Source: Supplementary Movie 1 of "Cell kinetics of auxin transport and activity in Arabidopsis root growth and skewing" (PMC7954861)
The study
The authors switch on synthesis of the plant hormone auxin in chosen cell types of living Arabidopsis seedling roots, using estradiol-inducible YUC1 and TAA1 (two auxin biosynthesis enzymes), and track single nuclei to study auxin movement, root growth and skewing.

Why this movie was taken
It is the raw fluorescence view behind the nucleus tracking, comparing seven roots side by side. Red is 35S:H2B-RFP (nuclei); green is DR5:VENUS, a reporter of auxin response; overlap can look yellow. Labels give the promoter driving the enzymes: pWER (epidermis), pSCR (endodermis), pSHR (stele), pAPL (phloem), pWOX5 (quiescent center), pCLE40 (columella and differentiated stele). Con is the pWOX5 line without estradiol; the others received 5 µM estradiol. Confocal z-stacks (30 slices, four tiles) were taken every 8.75 min for about 6 h; clock zero is 20 min after treatment. The printed scale bar reads 100 µm (the written description says 200 µm).

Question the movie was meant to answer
How do root growth and the DR5:VENUS signal behave over time in each line, and do they differ from the control?

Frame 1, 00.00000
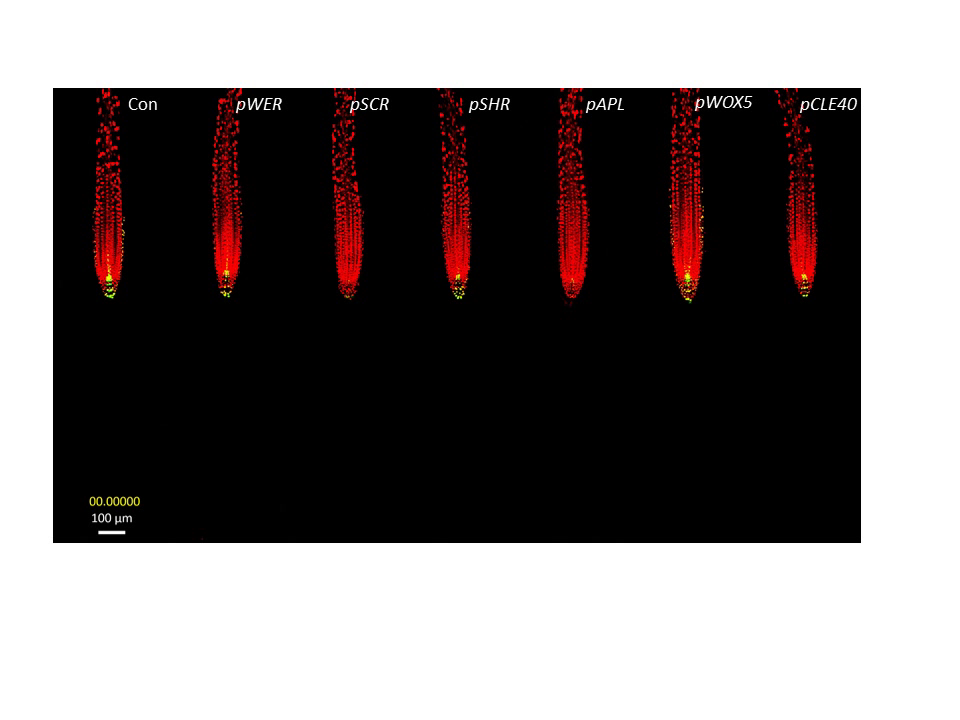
Each Arabidopsis root tip is a small growth engine. Meristem cells divide around the quiescent center, their daughters are displaced shootward and then elongate, and that elongation drives the tip forward. H2B-RFP nuclei show this layout, packed in files in the meristem and spaced apart where cells have lengthened. Auxin sets the pace. From other work, PIN carriers bring it down the stele to the tip and return it through the lateral root cap and epidermis, and excess auxin in elongating cells rapidly inhibits their growth. Estradiol will induce TAA1 and YUC1, which convert tryptophan to auxin in two steps, so each line tests whether the site of synthesis matters.

At 20 min after treatment, the roots still show what is probably their resting auxin pattern, because transcription, enzyme synthesis, auxin accumulation and VENUS maturation all take time. DR5:VENUS marks the usual response maximum around the quiescent center and columella in Con, pWER, pSHR, pWOX5 and, more modestly, pCLE40. Con and pWOX5, the same line, also show signal in outer flank cells, probably lateral root cap. pSCR is faint and pAPL almost silent, probably reflecting reporter or plant differences, so each root is best judged against its own start.

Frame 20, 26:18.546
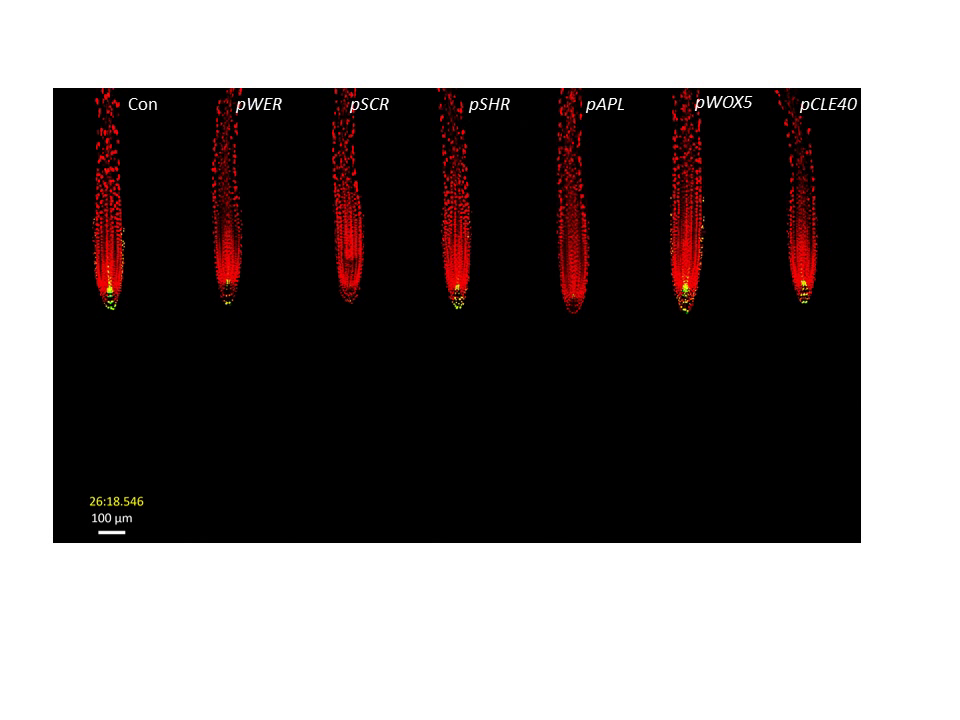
All seven roots are still growing, so by about 46 min after estradiol none of the inducible lines has stopped elongating. The tips are pushed forward by cells lengthening behind them, while the meristem and its auxin maximum travel along as a unit. Con, pWOX5, pSHR and pAPL advance about 35-45 µm by the printed bar. pWER and pCLE40 manage a little over half of Con's distance, and pSCR less still. Early growth inhibition is possible there, since auxin can slow elongation within minutes through AFB1, before transcriptional reporters respond. With one root per line and no pre-treatment rate, though, ordinary variation explains the lag equally well.

DR5:VENUS has not spread into new cell types. It keeps its resting place at the quiescent center and columella, with flank cells still marked in Con and pWOX5. Enzyme synthesis and VENUS maturation probably still limit the response. pWER's maximum looks weaker, but shifts in focal depth could account for that.

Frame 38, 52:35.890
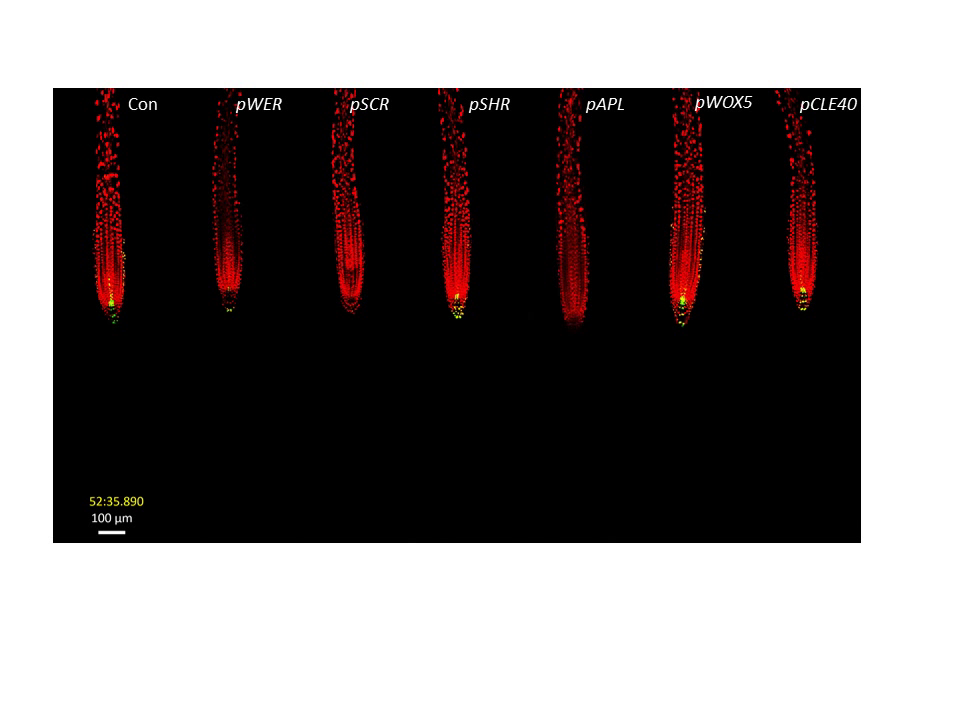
About 73 min after estradiol, all seven roots are still elongating, so new auxin has not yet shut down cell expansion in any line. By the printed bar, Con, pWOX5 and pAPL advance roughly 45-50 µm in this interval, pSCR about 40 µm and pSHR slightly less, while pWER and pCLE40 manage only about 25 µm. pSCR has sped up, so its earlier lag now looks more like ordinary variation than auxin inhibition. pWER and pCLE40 have stayed slow at a nearly steady pace, which fits either inhibition that began early or roots that were simply slower from the start.

Auxin response still has not spread beyond its resting domain: DR5:VENUS marks the quiescent center and columella in pSHR, pWOX5 and pCLE40, and flank cells in Con and pWOX5. Induced enzyme is probably still accumulating, with VENUS lagging behind any auxin rise. pWER's fainter maximum is not good evidence of lost response, because its inner H2B-RFP nuclei dim too, suggesting drift in depth.

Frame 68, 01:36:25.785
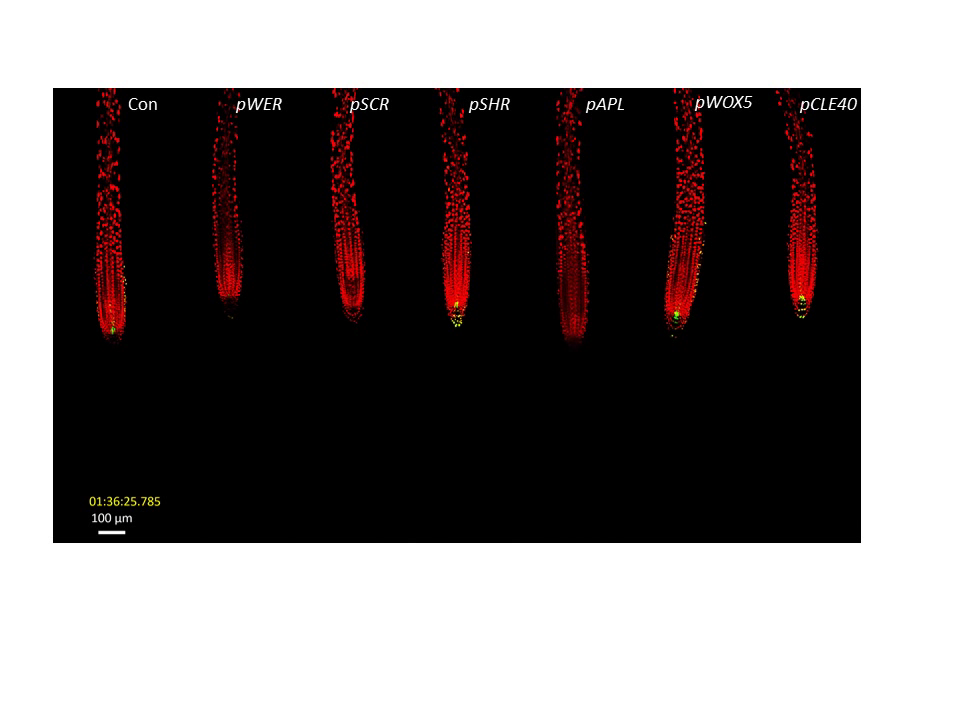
Growth inhibition now separates the estradiol-treated roots from the control, implying that induced auxin is restraining cell elongation by about 116 min. The gap widens from both sides: Con's quiescent center advances about 100 µm by the printed bar, roughly a quarter faster than before, while pSHR and pSCR drop to about half their previous rates and cover only 30-37 µm each. pWER and pCLE40, already slow, fall further to about 25-30 µm. pWOX5, the cleanest comparison because Con is the same line, slows to about 55 µm, while pAPL slows least at about 60-65 µm. pWOX5's tip also curves sideways, so one flank is probably elongating faster than the other.

DR5:VENUS still has not invaded new tissues. It stays bright in the tips of pSHR and pCLE40, so slowing precedes visible reporter spread. Probably auxin transport and rapid signaling reach elongating cells before VENUS accumulates there. The columella signals in Con and pWER fade together with their H2B-RFP, so depth drift, rather than lost auxin response, is the likelier cause.

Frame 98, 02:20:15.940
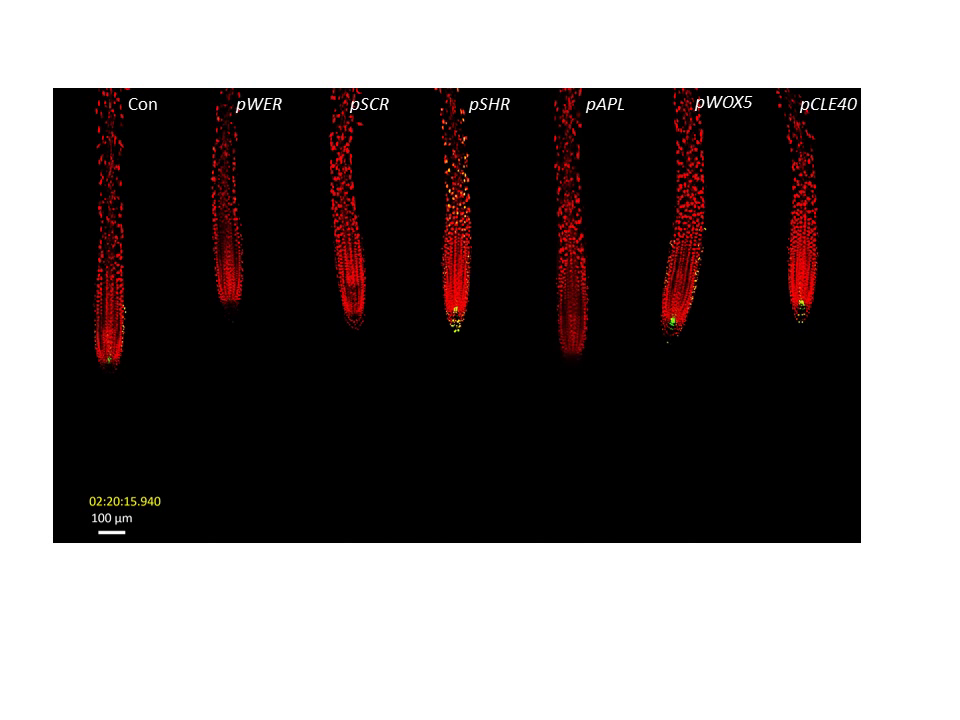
Stele-made auxin has now driven a transcriptional response in pSHR's elongating cells. DR5:VENUS appears in scattered nuclei there about 143 min after estradiol, first mainly in the outer files, and inner nuclei join at about 160 min, roughly 300-650 µm behind the tip by the printed bar. The intervening meristem stays largely unmarked, so this does not look like the tip maximum simply spreading backward. Auxin probably reaches these cells by leaving the stele radially, by returning shootward through outer tissues, or both. The outer lead is hard to explain by slow outward spread alone; a return through the outer tissues, greater sensitivity there, or dimming of deep nuclei could each produce it.

Con's quiescent center advances another 110 µm or so, while pWER, pSHR and pCLE40 manage only about 13-20 µm, and pSCR and pWOX5 about 25 µm, pWOX5 with continued sideways bending. pAPL still covers about 60 µm. pSHR's growth therefore fell before its reporter spread, fitting rapid auxin signaling plus VENUS delay. The other slowed roots show no comparable spread, so a visible DR5 response is not needed to detect inhibition.

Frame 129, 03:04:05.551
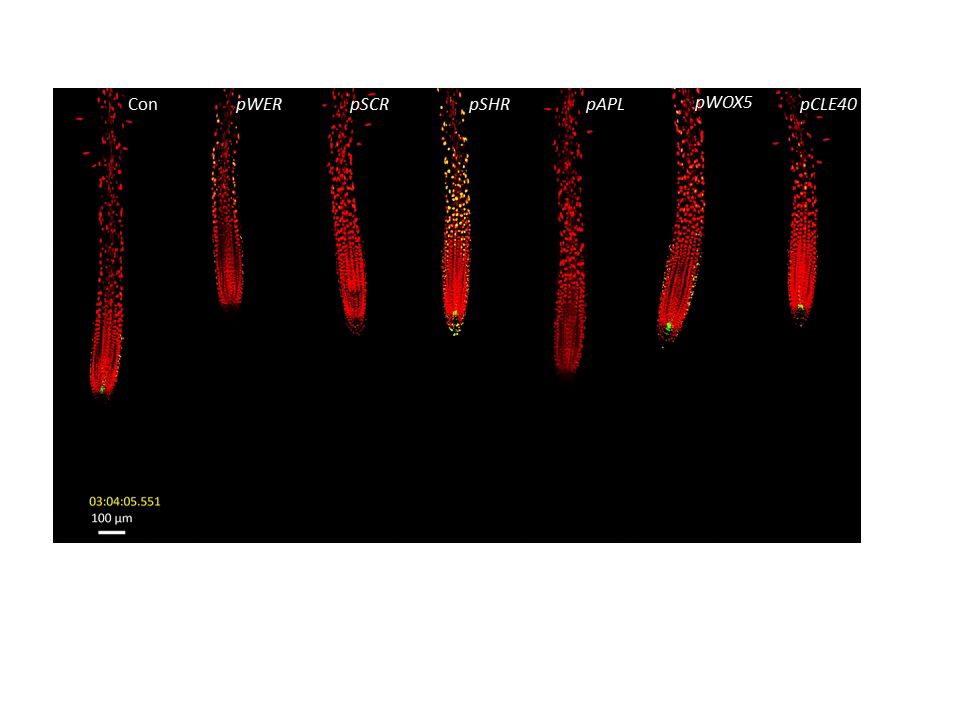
Auxin made in the epidermis has now reached transcriptional output where it is made. In pWER, outer nuclei on both flanks of the elongation zone switch on DR5:VENUS from about 178 min after estradiol, while inner nuclei stay largely unmarked. pSHR's response strengthens across inner and outer files and extends closer to the meristem, showing that stele-made auxin acts over a wider domain. By 204 min, pWOX5 and pCLE40 also show scattered weak responses well behind the tip. In pWOX5 the auxin has probably been carried shootward from the quiescent center. In pCLE40 the clearest early nuclei lie in a central file, and because this promoter is also active in differentiated stele, auxin made locally there is the simpler explanation. pSCR and pAPL remain silent, so pSCR's inhibition still lacks a visible reporter correlate.

Con advances another 115 µm and pAPL about 70 µm; the other five manage only 10-20 µm. Con's tip has begun to curve to the same side as pWOX5's, so bending in itself need not come from induced auxin. Nuclei protruding beyond the flanks of Con, pSCR, pAPL and pCLE40 have probably moved into growing root hairs. They lie nearer the tip in pSCR and pCLE40, as expected if cells mature after less elongation, though auxin can also promote hair growth.

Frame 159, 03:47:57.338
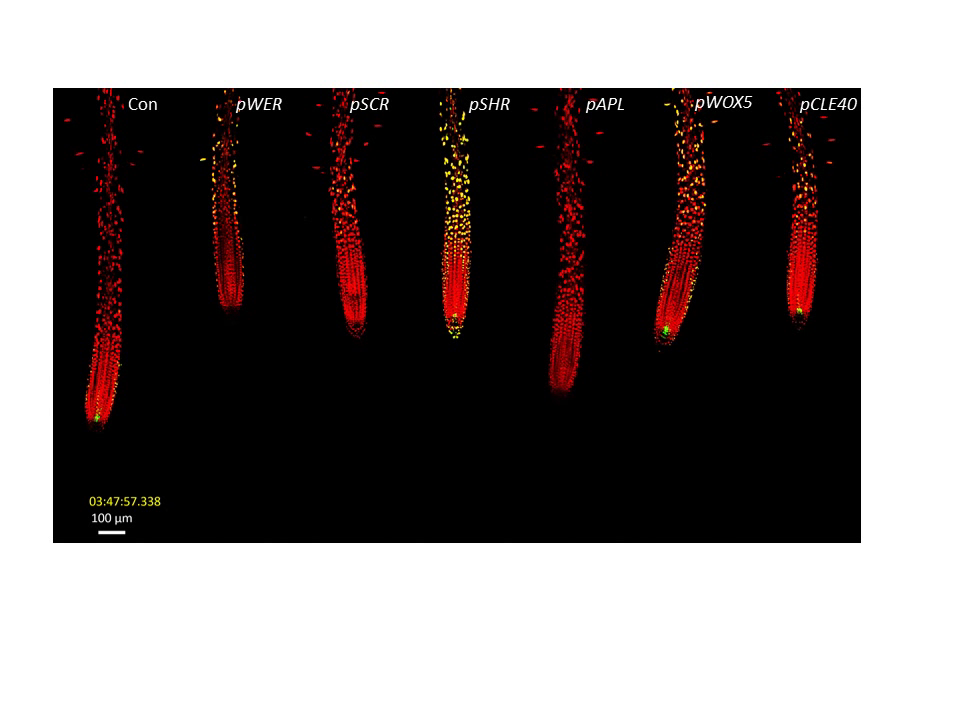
Auxin response has now reached elongating and maturing cells in every estradiol-treated root except pAPL. In pSCR, scattered nuclei behind the meristem switch on DR5:VENUS from roughly 230-240 min after estradiol, so its inhibition does have a reporter correlate, just a late one. pWOX5 and pCLE40 brighten about equally: by about 248 min many nuclei respond hundreds of micrometres from the quiescent center in both, while the meristem core between stays mostly unmarked. In pWOX5 that fits shootward transport through outer tissues, where flank cells beside the meristem are also marked, though the core may simply be less responsive. In pCLE40 central nuclei remain the brightest, fitting auxin made in differentiated stele. pWER's outer response strengthens, and from about 240 min inner nuclei in its older elongation zone begin to respond weakly, about an hour after the outer ones, so some epidermal auxin probably moves inward.

Protruding nuclei, probably in root hairs, carry DR5:VENUS in pWER and pWOX5 but not in Con, so auxin response reaches differentiating epidermis.

Con advances about another 105 µm and pAPL about 70 µm, both tips curving to the same side; the other five manage only about 8-15 µm. Response is thus still building well after elongation was restrained. pAPL's silence alongside milder slowing suggests weaker auxin output, or a poor reporter.

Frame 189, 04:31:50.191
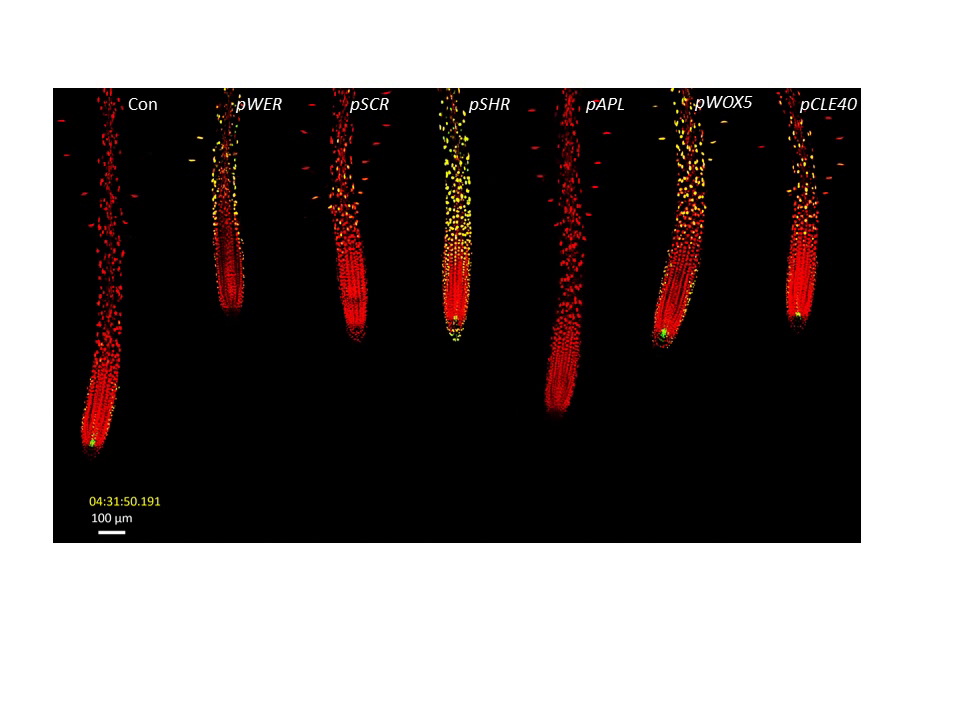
Auxin is now holding five roots almost still while their cells continue to differentiate. By about 292 min after estradiol, pWER, pSCR, pSHR, pWOX5 and pCLE40 add only about 5-15 µm, against 95-100 µm in Con and 75-80 µm in pAPL. Nuclei protruding into probable root hairs become more numerous in pSCR, appearing within about 500 µm of its quiescent center, while Con's nearest remain about 850 µm back. With little new elongation to separate hair cells from the tip, maturation advances toward the meristem; auxin may also promote hair growth directly. Neither can be the whole story, because pSHR, nearly stopped and the strongest responder, shows no protruding nuclei in the roughly 700 µm in view, unless its hairs lie out of focus.

DR5:VENUS strengthens in pSCR's transition and elongation region and now reaches some hair nuclei in pSCR and pCLE40, but none in Con. pSHR and pWOX5 keep strong responses behind a mostly unmarked meristem core. In pSHR, outer cells beside the meristem, probably lateral root cap and epidermis, are now marked too. pWER's response remains stronger outside, but its inner nuclei keep gaining signal, so inward movement is slow rather than absent. pAPL still shows no response, and its near-control growth suggests that little active auxin reaches its elongating cells, although poor reporter expression remains possible.

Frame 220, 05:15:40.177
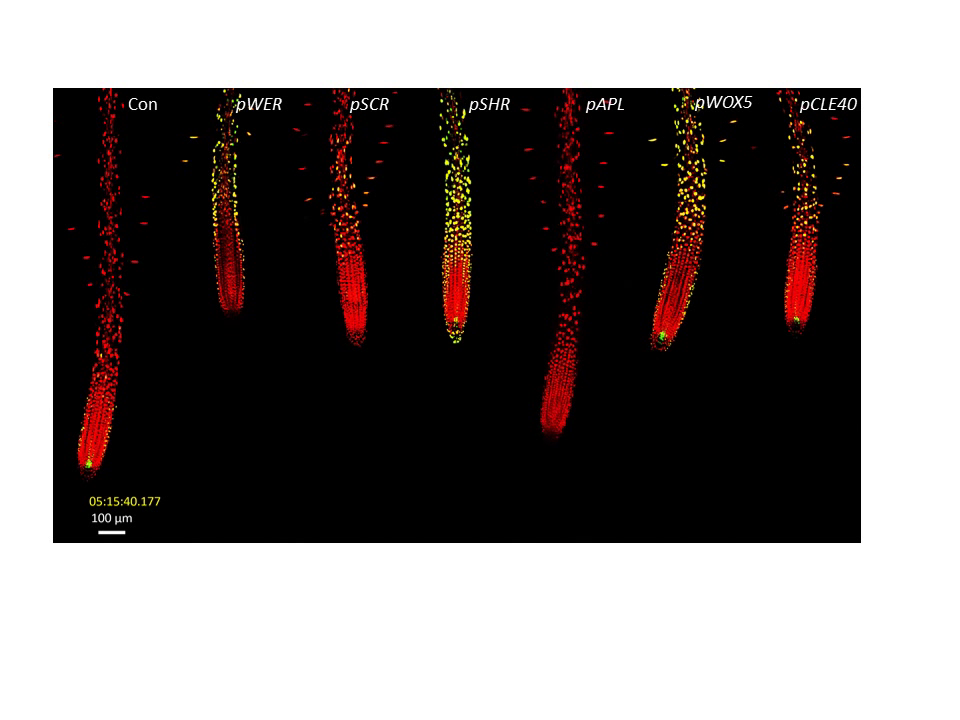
Elongation is still held back in the same five roots while auxin output keeps rising, so by about 336 min after estradiol none has escaped the hormone. pWER is nearly stationary, and pSHR and pWOX5 add only about 6-11 µm. pSCR and pCLE40 add about 16-19 µm, slightly more than in the previous interval, a hint of recovery at most. Con and pAPL each advance about 80-85 µm, so pAPL now matches the control. Part of that convergence comes from Con, whose pace has been slipping, perhaps from age or imaging conditions.

DR5:VENUS increasingly outweighs H2B-RFP in pSHR's elongating and maturing cells, consistent with continued stele synthesis or a long-lived reporter. pSHR's columella is also about a third brighter than an hour earlier with its H2B-RFP unchanged, as expected if stele auxin feeds the tip. The meristem cores of the responding lines remain mostly unmarked, but outer cells beside the pSHR and pWER meristems respond, probably lateral root cap and epidermis, and pWER's inner elongating cells keep catching up with its outer ones. A few nuclei at Con's transition zone show weak signal that has built up gradually, which could be ordinary local auxin response.

Con's nearest probable hair nuclei now lie about 700 µm from its quiescent center, closer than before. Hair emergence creeping toward the tip is therefore not unique to auxin treatment, though pSCR and pCLE40 still form hairs much nearer, at roughly 430-490 µm.

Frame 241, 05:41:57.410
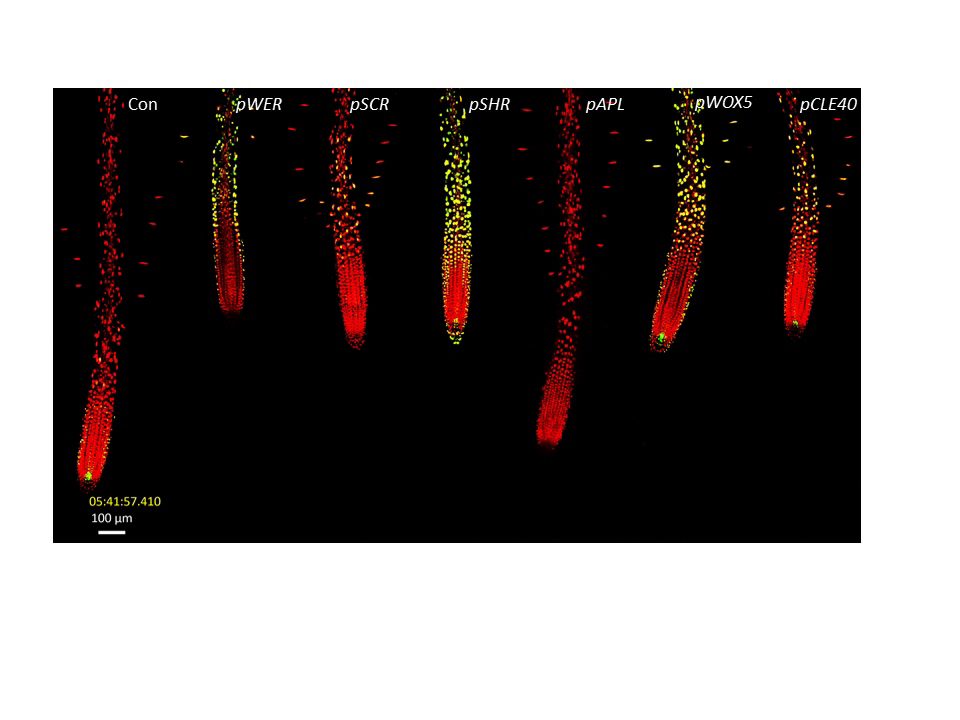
Auxin still restrains elongation in the same five roots about 362 min after estradiol. pWER, pSHR and pWOX5 advance only about 2-6 µm in these 26 min, while Con and pAPL each add about 45 µm. Con's pace is close to that of the previous interval, so its decline has levelled off. pSCR and pCLE40 creep 11-15 µm, a little faster than at their slowest, with their mature shafts stationary; elongation may be recovering slightly there, but it remains far below the control.

Hair growth, by contrast, continues. Con's protruding nuclei move roughly 25-40 µm farther from the root surface at nearly fixed axial positions, as expected if their cells have stopped elongating lengthwise and the nuclei follow growing hair tips. Cell maturation and hair outgrowth thus proceed whether or not the tip advances.

DR5:VENUS domains hold: broad in pSHR, strongest in outer cells but now clearly present in inner ones in pWER, largely behind the meristem in pWOX5, pSCR and pCLE40, and absent in pAPL. pWER is held as still as pSHR although its inner response is much weaker, so auxin acting in outer tissues may be enough to stop elongation. pSCR is also strongly inhibited despite the weakest reporter of the five, so DR5 brightness does not scale simply with growth restraint.

